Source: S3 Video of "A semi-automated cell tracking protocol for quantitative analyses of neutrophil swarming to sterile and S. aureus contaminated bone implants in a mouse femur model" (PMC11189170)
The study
The authors image the bone marrow of living, anaesthetised mice through a lens implant in the femur, beside a metal pin placed through the bone, and develop a semi-automated way to segment and track neutrophils there.

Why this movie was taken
It is the 6-hour time point of a series at 2, 4 and 6 hours after implantation. Catchup mice have tdTomato-expressing neutrophils (red). Left: sterile pin; right: pin contaminated with USA300 MRSA (bacteria not displayed here). Two-photon stacks, 60 µm deep, are shown as maximum projections, one every 30 s for 30 min. Circles mark cells detected by the tracking software and lines are their tracks; the meaning of the track colours is not stated. Cells displaced by less than 16 µm were filtered out and carry no track. No clock is printed. Scale bars 100 µm.

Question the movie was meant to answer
How do neutrophils move near the pin 6 hours after surgery, and does this differ between a sterile and a contaminated pin?

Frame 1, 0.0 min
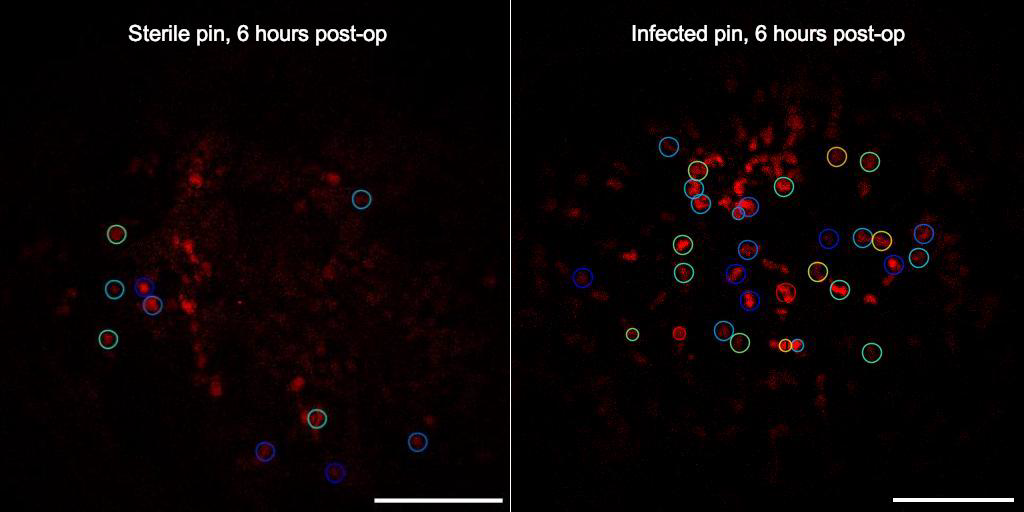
Neutrophils in the marrow of a living mouse are being filmed beside a metal pin six hours after surgery drilled through bone and vessels. Marrow makes and stores these cells, so responders can come from the local reserve as well as from blood. In other tissues, damage signals such as ATP and formyl peptides start their chemotaxis, and the arriving cells release LTB4 and chemokines that recruit more, producing a swarm (PMC9038224). *S. aureus* adds its own formyl peptides and other bacterial products, but also toxins that kill neutrophils and factors that block their chemotaxis (PMC2662796). The comparison asks whether bacteria change motility beyond what the surgical injury causes.

Near the sterile pin, bright tdTomato-positive neutrophils are sparse, with several strung in a row, possibly along a vessel or tissue edge. Near the contaminated pin they are more numerous and brighter, and many crowd into a loose group, with some elongated bodies suggesting polarised, crawling cells. About 30 cells are circled there against about 10 on the sterile side, but circles mark only cells that move at least 16 µm; counting all clearly bright bodies, the ratio is nearer two to one. This fits stronger recruitment, though each side is one field, and imaging depth, marrow clarity or display scaling could contribute. Most cells of the sterile row are uncircled, so they are probably nearly stationary. A single frame cannot show whether the contaminated-side group is a growing swarm, a settled cluster or resident marrow cells; neither bacteria nor pin surface is visible.

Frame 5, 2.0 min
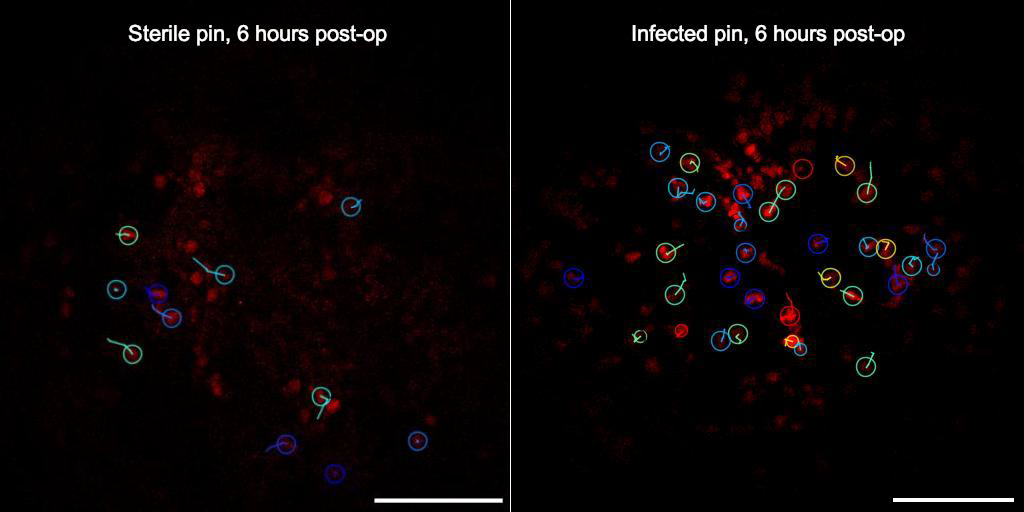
Neutrophils are crawling beside both pins, so the surgical injury alone is enough to keep them motile at six hours. Beside the sterile pin, several cells near the row move about 15-25 µm in two minutes, and most head the same way, toward or across the row. Others barely move, so tissue drift cannot explain it. A shared attractant or a vessel or matrix track probably guides them, but so few cells could align by chance.

Beside the contaminated pin, the fastest cells cover similar distances, about 10-13 µm/min and within the range for neutrophils crawling in other tissues, while some neighbours only jiggle. Here too the headings are biased: of some two dozen cells that clearly move, about 16-18 shift from the crowd toward the bright pair below it, and only two go the opposite way. A distant attractant could bias them all, or the marrow itself could be creeping; the distances differ too much between cells for rigid drift alone. The crowd does not visibly tighten, so this is a shared drift of cells, not a swarm converging on one point. So far, contamination goes with more cells, not clearly faster ones.

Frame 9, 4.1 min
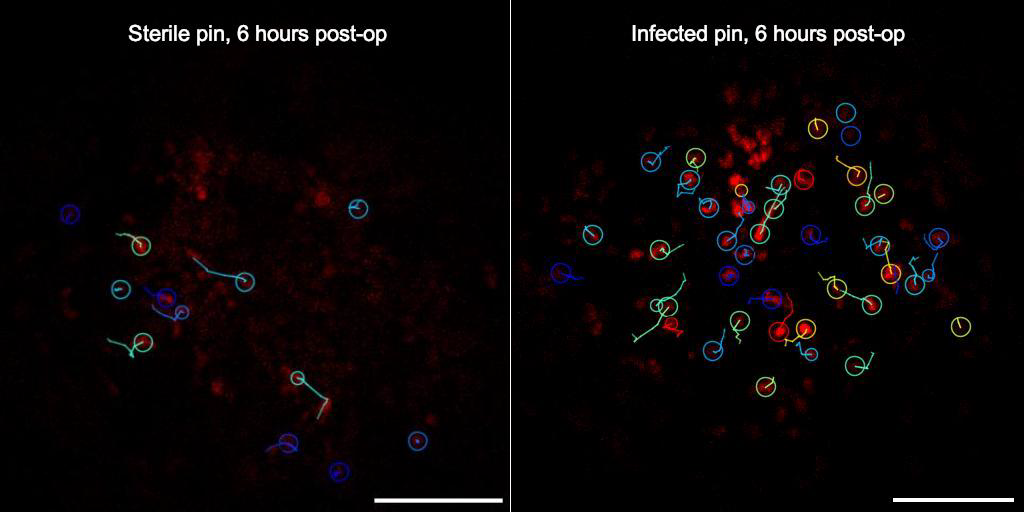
Neutrophils beside the contaminated pin now show some local coordination. Two cells leaving the crowd keep crawling the same way, about 19 µm each in two minutes, and a third lines up behind them as a short file. They could be following a shared vessel or matrix edge, or a cue left by the leader; the file points away from the crowd, so the crowd's centre is not attracting every cell. The untracked cells within the crowd look somewhat more compact, but changes in depth could mimic that.

On the crowd's outer side, two neutrophils crawl straight toward each other, closing from about 45 to 10 µm, one of them by almost 29 µm, so their circles overlap. The bright pair does not become a lasting aggregate: its cells slide past each other and end side by side, about 22 µm apart. Elsewhere one cell moves roughly 15 µm in 30 seconds, then slows near a neighbour whose track soon ends, so identities there are uncertain.

Beside the sterile pin, two cells keep their heading, while others pause or turn back. The three tracked on the flank of the row still edge toward it by about 3-10 µm, so a shared cue there remains possible. Stop-and-go crawling occurs beside both pins.

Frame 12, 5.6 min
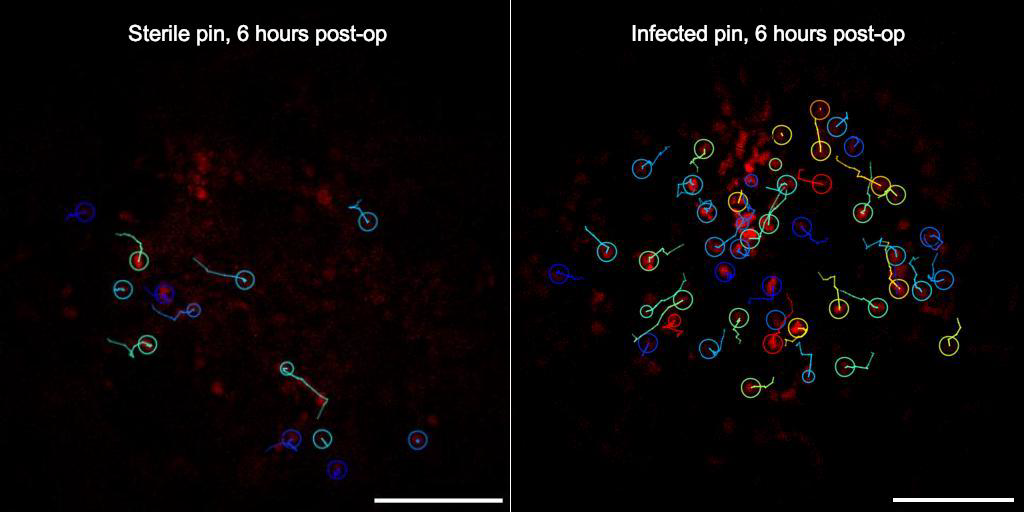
Beside the contaminated pin, a few neutrophils gather just below the main crowd, the most swarm-like behaviour so far, though modest. The file's leader advances only about 9 µm, bending toward bright cells at the crowd's lower edge as some of those shift down to meet it. Its follower moves about 12 µm, while the third cell stalls. A short-range cue such as LTB4 could draw them together, but so could a shared path, and depth projection can make cells seem to touch.

The upper crowd loosens into more elongated, probably crawling cells, so the compaction suggested earlier did not last. Nearby, one cell moves about 16 µm away from the crowd and another covers roughly 15 µm in the last 30 seconds, so any attraction is local. The bright pair stays separate.

Beside the sterile pin, one earlier fast cell has stopped and several others crawl 9-12 µm in differing directions, without gathering. Neutrophils there keep moving intermittently; the difference between pins still lies more in number and grouping than in speed.

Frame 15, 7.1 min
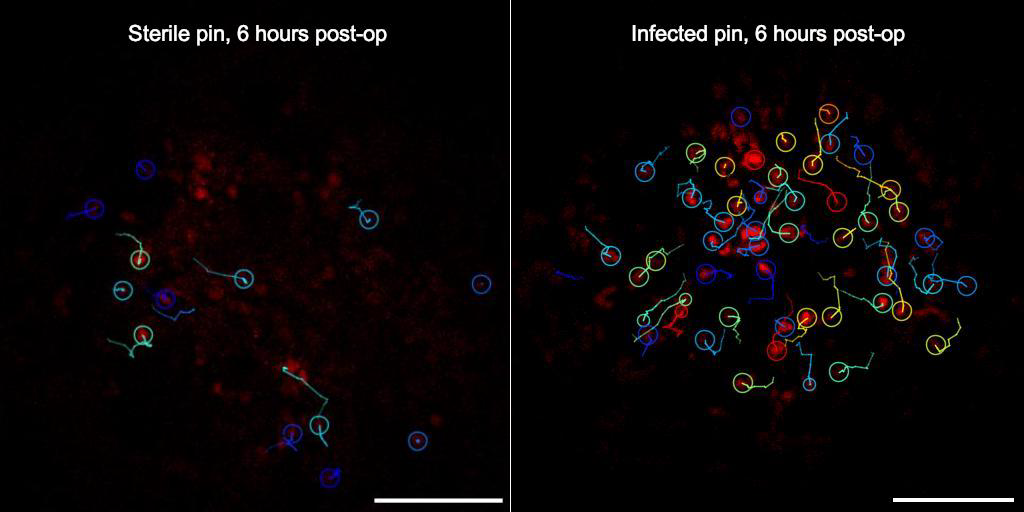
Near the contaminated pin, neutrophils overlap briefly inside the crowd while most others keep crawling in a shared direction. In the upper crowd, two bright bodies touch by 6.6 min and appear as one at 7.1. That body is about 10-12 µm across, the size of a single neutrophil, and looks larger only because its software circle closely matches the cell. One cell may have slid over the other or left the imaged depth, so this is no evidence for an aggregate.

The gathering below the crowd persists but gains little clear momentum. One neutrophil crawls about 16 µm toward it from above and another about 14 µm from below, while two others move away by similar distances. Across the field, about two thirds of clearly moving cells still shift from the crowd toward its lower side, with eight going against them. That is a weak common bias, unlike purely random crawling, but not a self-amplifying swarm. Tracks also end inside the gathering, so membership is uncertain.

Beside the sterile pin, the tracked neutrophils mostly pause or move 11 µm or less, and none visibly gather. The typical one shifts about 3 µm in 90 seconds against about 9 µm beside the contaminated pin, so the pins now differ in motility too.

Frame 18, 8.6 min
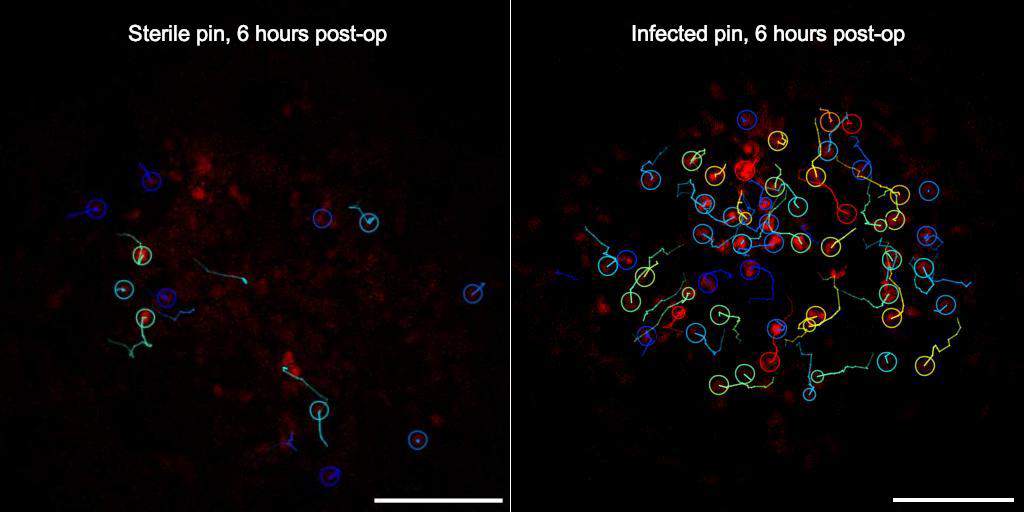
Beside the contaminated pin, one loose gathering of neutrophils disperses while most cells keep moving the shared way, so clustering is local and reversible. In the gathering below the crowd, the overlapping bright bodies draw apart into a loose row, with one cell crawling about 13 µm outward; any shared cue has probably faded or been outcompeted. The bright body in the upper crowd is followed as one cell and shifts about 10 µm in 90 seconds, in the common direction. It is therefore better read as a single bright neutrophil on the move than as a held cluster.

Lower down, one tracked neutrophil approaches a neighbour, closing from about 20 to 9 µm, while the original bright pair drifts apart. A bright, irregular cell also appears near the field's centre within the last minute; it probably crawled in from outside the imaged depth.

Beside the sterile pin, one neutrophil moves about 14 µm in a minute, then stops, and several others move 10-12 µm without gathering. The typical tracked cell there still shifts only about 3 µm in 90 seconds, against about 10 µm beside the contaminated pin. The motility difference seen at 7.1 minutes therefore persists, although sterile cells are few.

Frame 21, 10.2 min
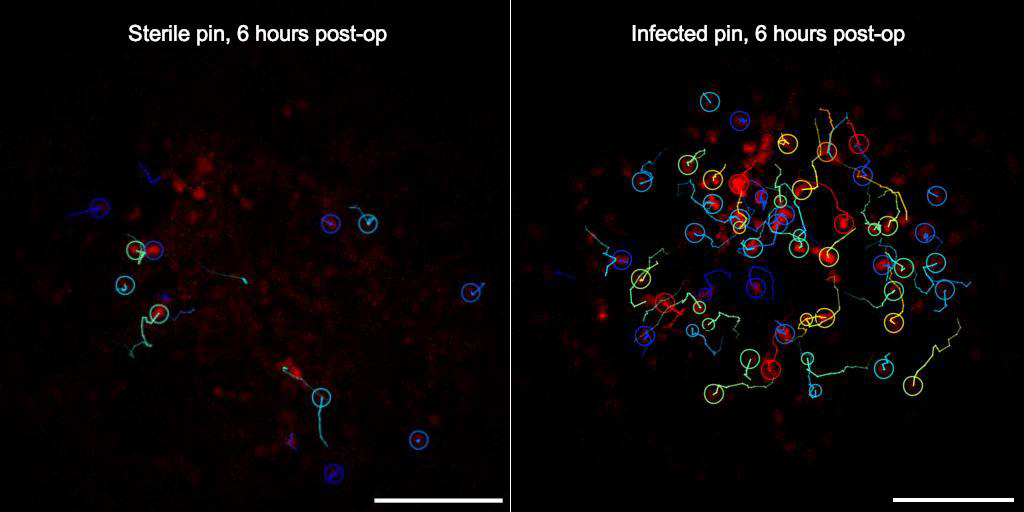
Beside the contaminated pin, the bright neutrophil in the upper crowd crawls onward as a single cell. It travels about 12 µm in 90 seconds, against roughly 3 µm of shift shared by all tracked cells. Its steady roundness comes from the circle drawn round it, so shape says nothing about adhesion here.

Local traffic partly leans inward. Two neutrophils on the crowd's outer side crawl about 16-17 µm toward it, and two cells in the loosened row move upward, narrowing their gap from about 15 to 10 µm. A residual short-range cue could explain this. But one neutrophil runs about 24 µm through the crowd and out along the common heading, and another leaves the field's edge by about 19 µm, so there is no general convergence on the crowd. Farther down, a tracked neutrophil advances about 10 µm past its neighbours, within the range of ordinary crawling.

Beside the sterile pin, cells still move only about 10-12 µm, without a new gathering. Abrupt track jumps and endings make some identities uncertain.

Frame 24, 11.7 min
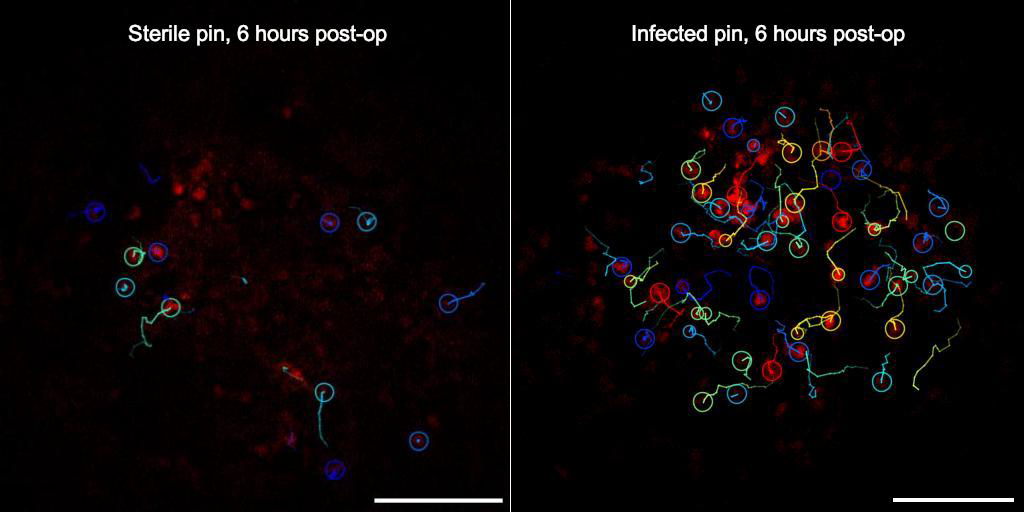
Beside the contaminated pin, the bright neutrophil of the upper crowd loses its simple outline and is joined by neighbours. Within 30 seconds its bright body spills beyond its circle and becomes irregular, and by 11.7 minutes a separate bright body lies just above it. It could be one cell elongating, or newcomers pressing against it. The thin line that seems to link it to the bright cells higher up is its drawn path, so no chain of touching cells is shown, and depth projection could also join separate cells.

The inward lean seen at 10.2 minutes does not last. One neutrophil leaves the area below this body by about 16 µm. Another elongates and crawls about 17 µm away from the crowd, reaching the start of a path already taken by a cell farther down; a shared matrix or vessel route could guide both, as could one attractant. Lower down, a third neutrophil speeds up, covering about 18 µm, while a bright neighbour barely moves.

Beside the sterile pin, an isolated neutrophil travels about 19 µm, mostly in one 30-second burst, without joining others. If the track is right, bursts this fast do not require bacteria.

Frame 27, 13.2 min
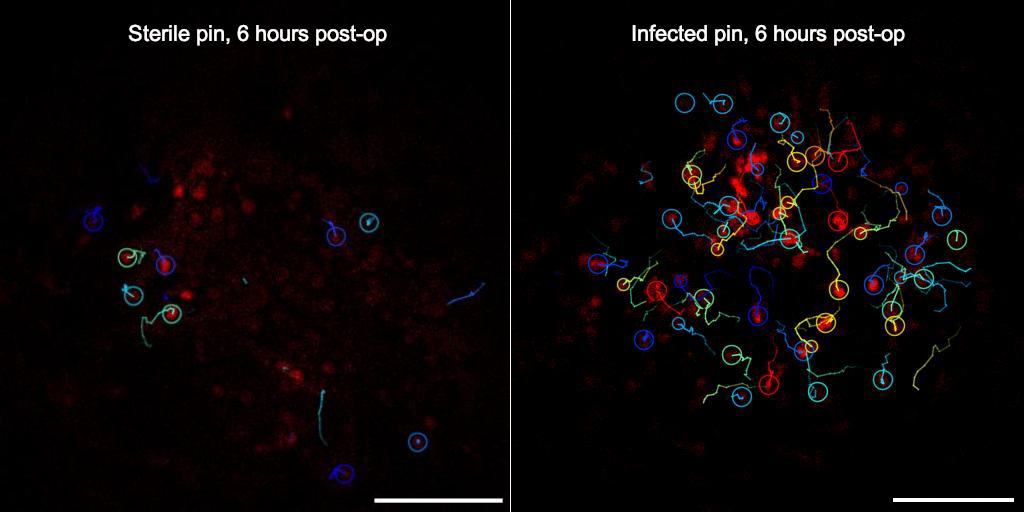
Beside the contaminated pin, neutrophils bunch and then come apart within 90 seconds, which best fits cells that are only loosely held together. At 12.2 minutes several bright bodies form one irregular patch about 20 µm across; it then narrows into a column and separates into distinct bodies, leaving one rounded cell below the rest. An adherent plug or a strong self-amplifying swarm would be expected to tighten instead.

Elsewhere, neutrophils disperse or meet in pairs. The cell that reached its neighbour's earlier path follows it for another 12-13 µm, supporting a shared tissue route, though attraction to the cell ahead would look similar. One cell crawls about 20 µm steadily outward. Another closes on a neighbour from about 36 to 13 µm, and a third comes within about 8 µm of one, close enough for contact if their depths match.

Beside the sterile pin, two neutrophils move about 12 µm, and an untracked bright cell appears near the row, probably arriving from another depth. Both isolated cells with long paths drop out of detection, so the sterile burst I cited at 11.7 minutes is less secure.

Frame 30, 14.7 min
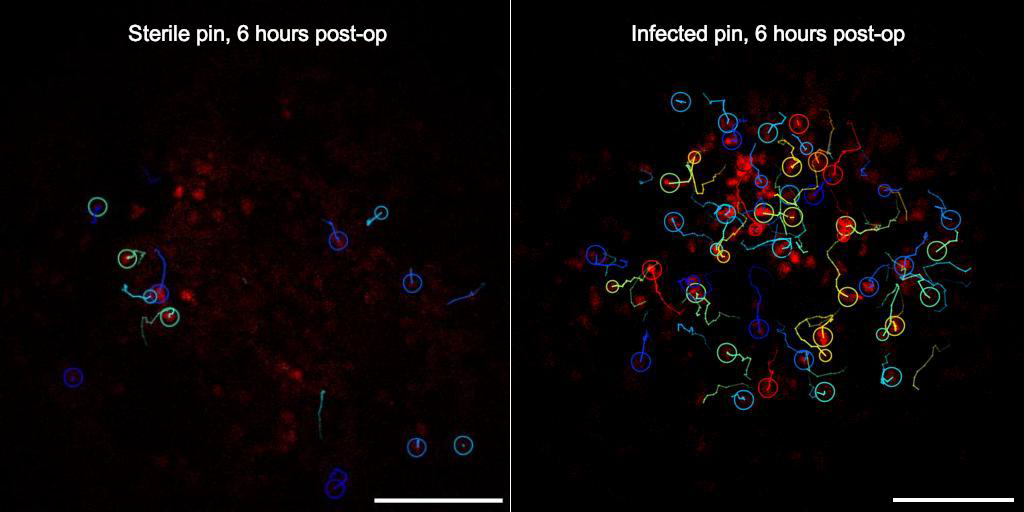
Neutrophils beside the sterile pin now meet, showing that local encounters do not require bacteria. One crawls steadily about 24 µm in 90 seconds, roughly 16 µm/min, while a second moves about 13 µm toward its path; their gap closes from about 35 to 7 µm near two cells that hardly move. They could share a damage- or neutrophil-derived cue, or simply a route. This visible, continuous run supports bacteria-independent fast crawling better than the doubtful sterile burst.

Beside the contaminated pin, the former column stays broken into a loose patch. Several bright bodies emerge at the crowd's lower edge, perhaps arriving from another depth. A tracked neighbour crawls about 14 µm up to a bright neutrophil and overlaps it; by 14.7 minutes two bodies lie end to end there, but projection leaves actual contact unconfirmed. Meanwhile a previously overlapping pair separates to about 30 µm, and another cell crawls 19 µm outward. Meetings remain brief and local, without convergence on any one point, while most tracked cells keep shifting the shared way.

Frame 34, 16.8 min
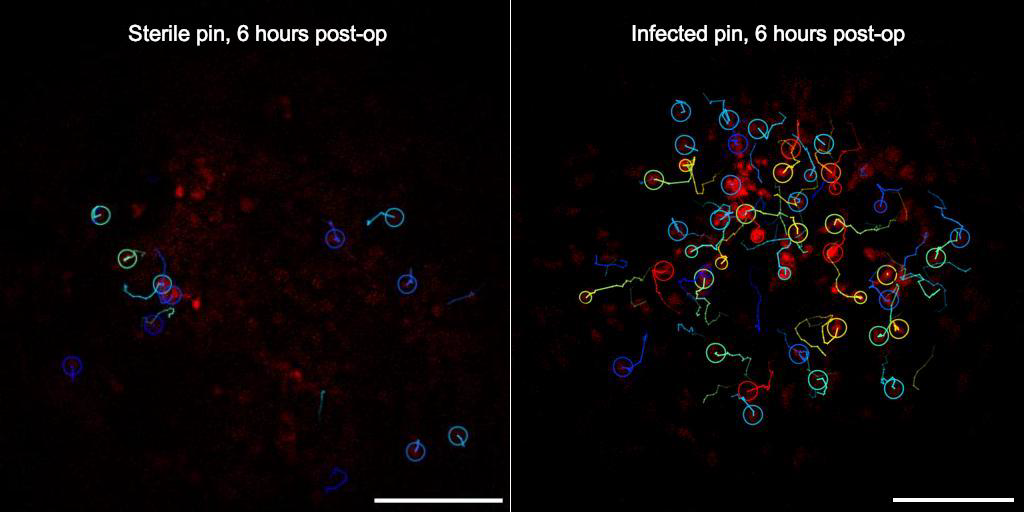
Neutrophil contacts beside the contaminated pin stay brief, so no meeting here builds into a growing swarm. The two cells that overlapped at 14.7 minutes part from about 12 to 24 µm, each still bright. Most moving cells still share the earlier heading, by about two to one, with individual runs superposed on it. One cell moves about 20 µm in from the crowd's outer edge, and another crawls a similar distance down to the loose patch at its lower edge, but others leave by 15-24 µm, one mostly in the first 30 seconds and another mostly in the last minute. The upper crowd dims and thins, through dispersal or a change in depth, so any LTB4-like relay is probably weak or short-lived here.

Beside the sterile pin, the two neutrophils that met stay about 11 µm apart, without visibly drawing in others. They may have reached a shared target or simply paused; elsewhere movement is about 10-13 µm.

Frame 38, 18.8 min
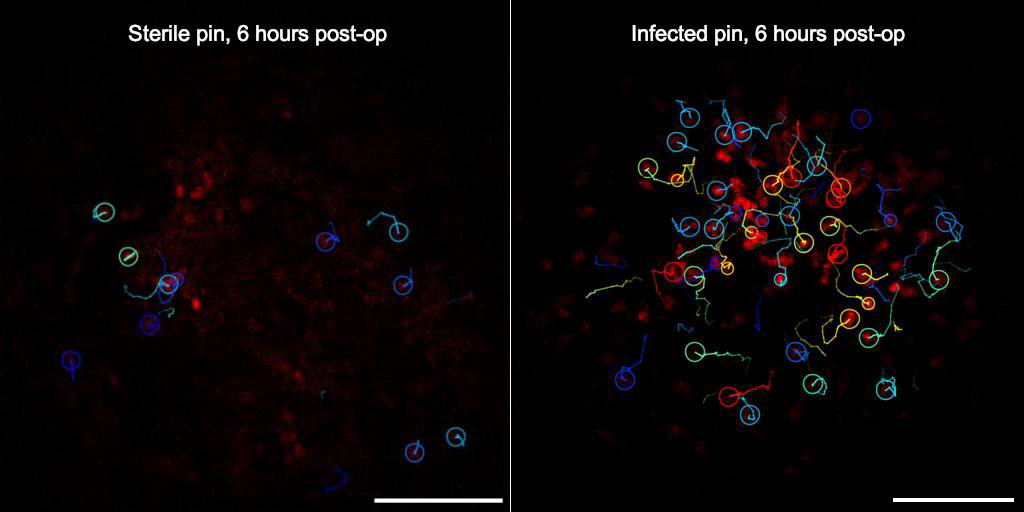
Neutrophils beside the contaminated pin regroup locally, again without a field-wide swarm. In the upper crowd, bright cells reappear within 30 seconds and pack into an irregular mass by 18.3 minutes, so the thinning I noted at 16.8 minutes was not lasting dispersal; such fast recovery suggests a depth change contributed. One tracked neutrophil crawls about 16 µm down to a bright, circled cell below the mass, overlapping it by 17.8 minutes. Their outlines then merge, which could be contact or only overlap.

Farther down, one neutrophil moves about 13 µm and another about 20 µm toward the neighbourhood of a slower cell; their gaps to it narrow from about 32 to 20 µm and 29 to 25 µm. A short-range cue could draw them in, but two lower cells crawl 17-18 µm outward.

Beside the sterile pin, the earlier pair stays together without recruits, and the largest tracked displacement is about 12 µm.

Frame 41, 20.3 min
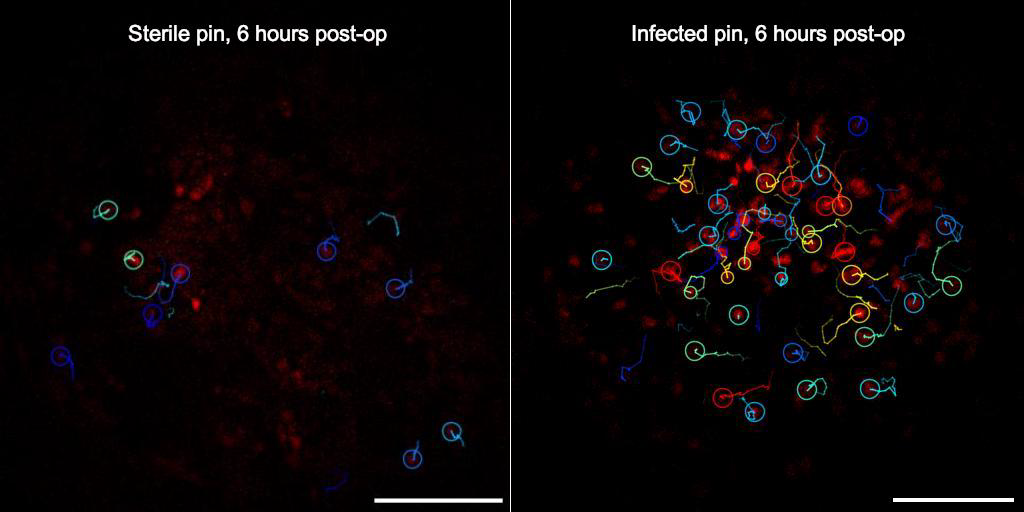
Neutrophils beside the contaminated pin let go of one another as readily as they meet, so the regrouping seen at 18.8 minutes does not grow into a stable swarm. The upper mass stretches into a chain within 30 seconds, then resolves into dimmer, separate bodies; loose crowding or a depth change could explain both its formation and loss. A tracked neutrophil, probably the one that overlapped the bright cell below the mass, crawls about 26 µm onward while slowing. The bright cell trails it by only about 8 µm the same way, so any contact was brief, though both share a direction.

Elsewhere, one neutrophil moves about 18 µm toward another, narrowing their gap from 26 to 10 µm. Farther down, two cells close from about 20 to 14 µm before one track ends, so I cannot tell whether they touched. Short-range attraction or chance encounters could produce either approach.

Beside the sterile pin, most tracked cells move less than 10 µm. One track of the earlier pair ends, leaving its fate uncertain, while the other cell crawls on toward the row; no recruits gather.

